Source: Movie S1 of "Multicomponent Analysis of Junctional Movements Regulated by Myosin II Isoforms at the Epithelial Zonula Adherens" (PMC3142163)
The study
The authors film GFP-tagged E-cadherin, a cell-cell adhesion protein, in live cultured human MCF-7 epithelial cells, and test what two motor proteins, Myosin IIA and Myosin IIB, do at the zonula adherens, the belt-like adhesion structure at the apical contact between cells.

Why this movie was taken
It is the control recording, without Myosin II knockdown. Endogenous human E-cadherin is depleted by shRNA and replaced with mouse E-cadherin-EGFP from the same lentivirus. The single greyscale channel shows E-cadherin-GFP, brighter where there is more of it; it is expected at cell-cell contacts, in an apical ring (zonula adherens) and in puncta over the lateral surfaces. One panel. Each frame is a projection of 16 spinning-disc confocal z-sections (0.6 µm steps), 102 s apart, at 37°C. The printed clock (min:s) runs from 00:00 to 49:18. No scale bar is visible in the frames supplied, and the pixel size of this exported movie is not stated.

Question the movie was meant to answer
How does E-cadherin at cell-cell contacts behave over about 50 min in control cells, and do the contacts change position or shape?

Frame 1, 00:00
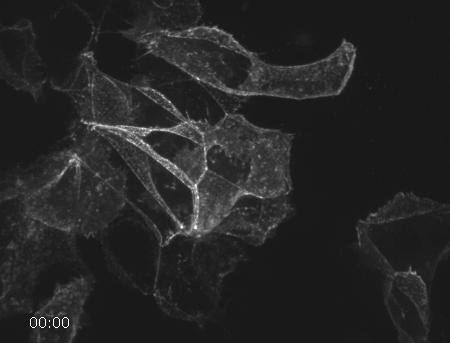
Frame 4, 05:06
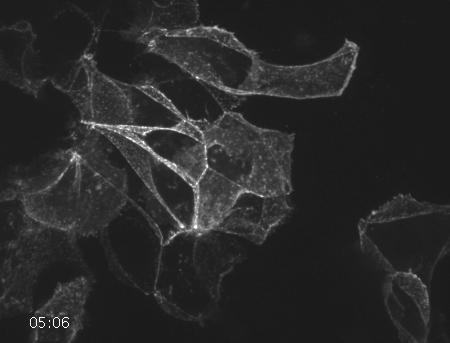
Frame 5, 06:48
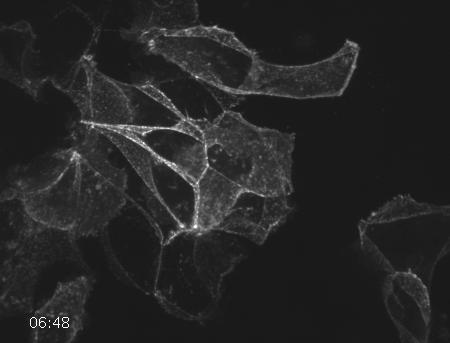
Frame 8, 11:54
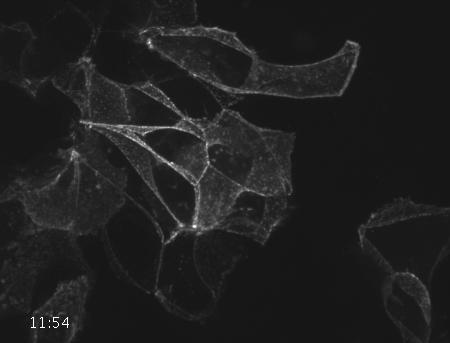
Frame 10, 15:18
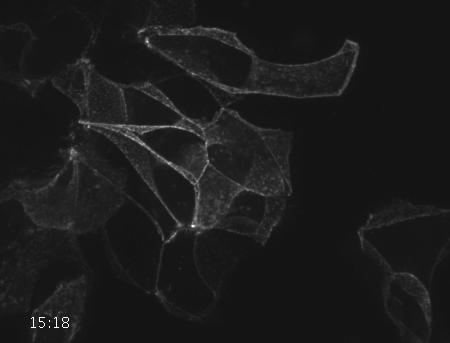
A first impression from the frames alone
Both converging vertices also move together toward a dark region that may hide a non-expressing cell. Frames: besides approaching each other, both vertices shift slightly outward in the same direction, toward the dark area. The right-hand central vertices and the separate cells at the far right do not share this shift, so simple field drift is unlikely. The area looks as dark as or darker than the cell-free background and is bordered by E-cadherin-bearing edges. Inference: cells with little or no GFP may lie there, showing up by excluding background fluorescence, and could be pulling on the bright cells. The puller would then be invisible in this channel. A bare gap with retracting edges remains possible.

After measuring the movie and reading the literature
Junction corners creep toward possibly unlabelled neighbouring cells
In one movie, two bright cell corners move closer together and also creep a few micrometres toward a dark area that is faintly brighter than open background and may hold cells lacking the fluorescent label, but nothing in the movie shows that such cells do the pulling.

First, what could not be tested: no transmitted light, dye, mCherry channel or laser cut is available, so neither the cell in the dark area nor any pull by it can be shown.

The first reader saw two left-hand corners of a bright cell island come together and shift outward toward a dark area, and suggested that an unseen, unlabelled cell pulls them.

The movement is real in 2 of 2 corners, in one field. Over 49 min the upper tip moves about 9 px left and 8 down; the lower corner about 6 left and 6-9 up. Their separation falls from roughly 36-40 to 21-24 px. At an inferred 0.47 um/px the leftward part is 3-4 um. It is not uniform drift: the far-right cells go slightly right and down. Nor is it private to the two: 11 of 12 left-hand corners move left, and so do 28 of 39 others, though less on average. The fairer test is direction. All 4 tracked corners near the dark area move toward it, against 7 of 17 near open field. The sample is small and its corners share cells.

The stated darkness is wrong. The area is slightly brighter than open field. After a haze model, 28 of 28 and 27 of 27 blocks lie above the open-field 95th percentile, but none exceeds the open-field maximum, and no outline is visible inside. This mildly favours dim cells there, for a different reason from the reader's.

The paper makes hidden cells plausible. In Fig 1B a converging fan abuts GFP-black space filled with human-E-cadherin-positive cells; Fig S1 controls show Myosin II-stained cells in GFP-black space. These are other fields.

Pulling is untested. The speed is near the published control value of 1.0 nm/s, which the authors attribute to small, probably stochastic tension imbalances. Shortening of the edge between the corners, or retracting lamellae, would look alike; the dark area grows, then partly shrinks. S2 crops these corners out, and border corners in S4 move both ways. Figures 1-4 and S1-S4 were all viewed; none tracks these corners.

Conclusion: shift confirmed, 'as dark as background or darker' refuted, unlabelled cells likely (0.65), their role as puller unproven (0.25). Neighbours tugging on junctions is known. What is left as new is four corners in one field moving toward one dark area.

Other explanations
1. Bare gap with contracting or retracting edges: lower-left lamellae retract and the area first grows; against, the brightness excess and stained examples. About 0.3. 2. Contraction by the visible or dim cells along the V1-V2 edge, or island spreading, with no outside puller: explains convergence directly; not excluded; overlaps with tension imbalance. About 0.4. 3. Uniform stage drift: rejected as sole cause, regions move in different directions; a small common leftward part (median -1.7 px) is allowed for, and all 4 corners still move toward the dark. 4. Tracker sliding: inflates V1 but not its tip shift. 5. Focus, bleaching or display change: grey levels vary over time; cannot be fully excluded, but would not readily shift bright tips coherently.

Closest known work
Nearest: PMC3142163 (source, opened): same cells, speed range, tension-imbalance idea and mosaic expression; what is left as new is only that four border corners in one field, V1 and V2 among them, move toward one GFP-dark area. PMC6756789 (opened, passages): myosin IIA gives tugging force across junctions in cell pairs; same principle, differs in doublets and traction measurement. PMC5241865 (opened, passages): contractility clustered at tricellular contacts displaces tight junctions on EpCAM loss; differs in the perturbation. PMC11500814 and PMC4775222 (abstracts only): converging vertices in a model and in fly axis elongation.

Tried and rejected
First V1 track started 10 px off the tip, replaced by tip-started, reverse and jittered tracks. Excluded-fluorescence shadow: rejected, the area is brighter than open field. Haze alone: weakened, not eliminated; some open blocks exceed every left-dark block. Steady gap closure: rejected. S2 as independent check: region cropped out. Eight literature searches found no mosaic-labelled test of vertex pulling among the results shown.

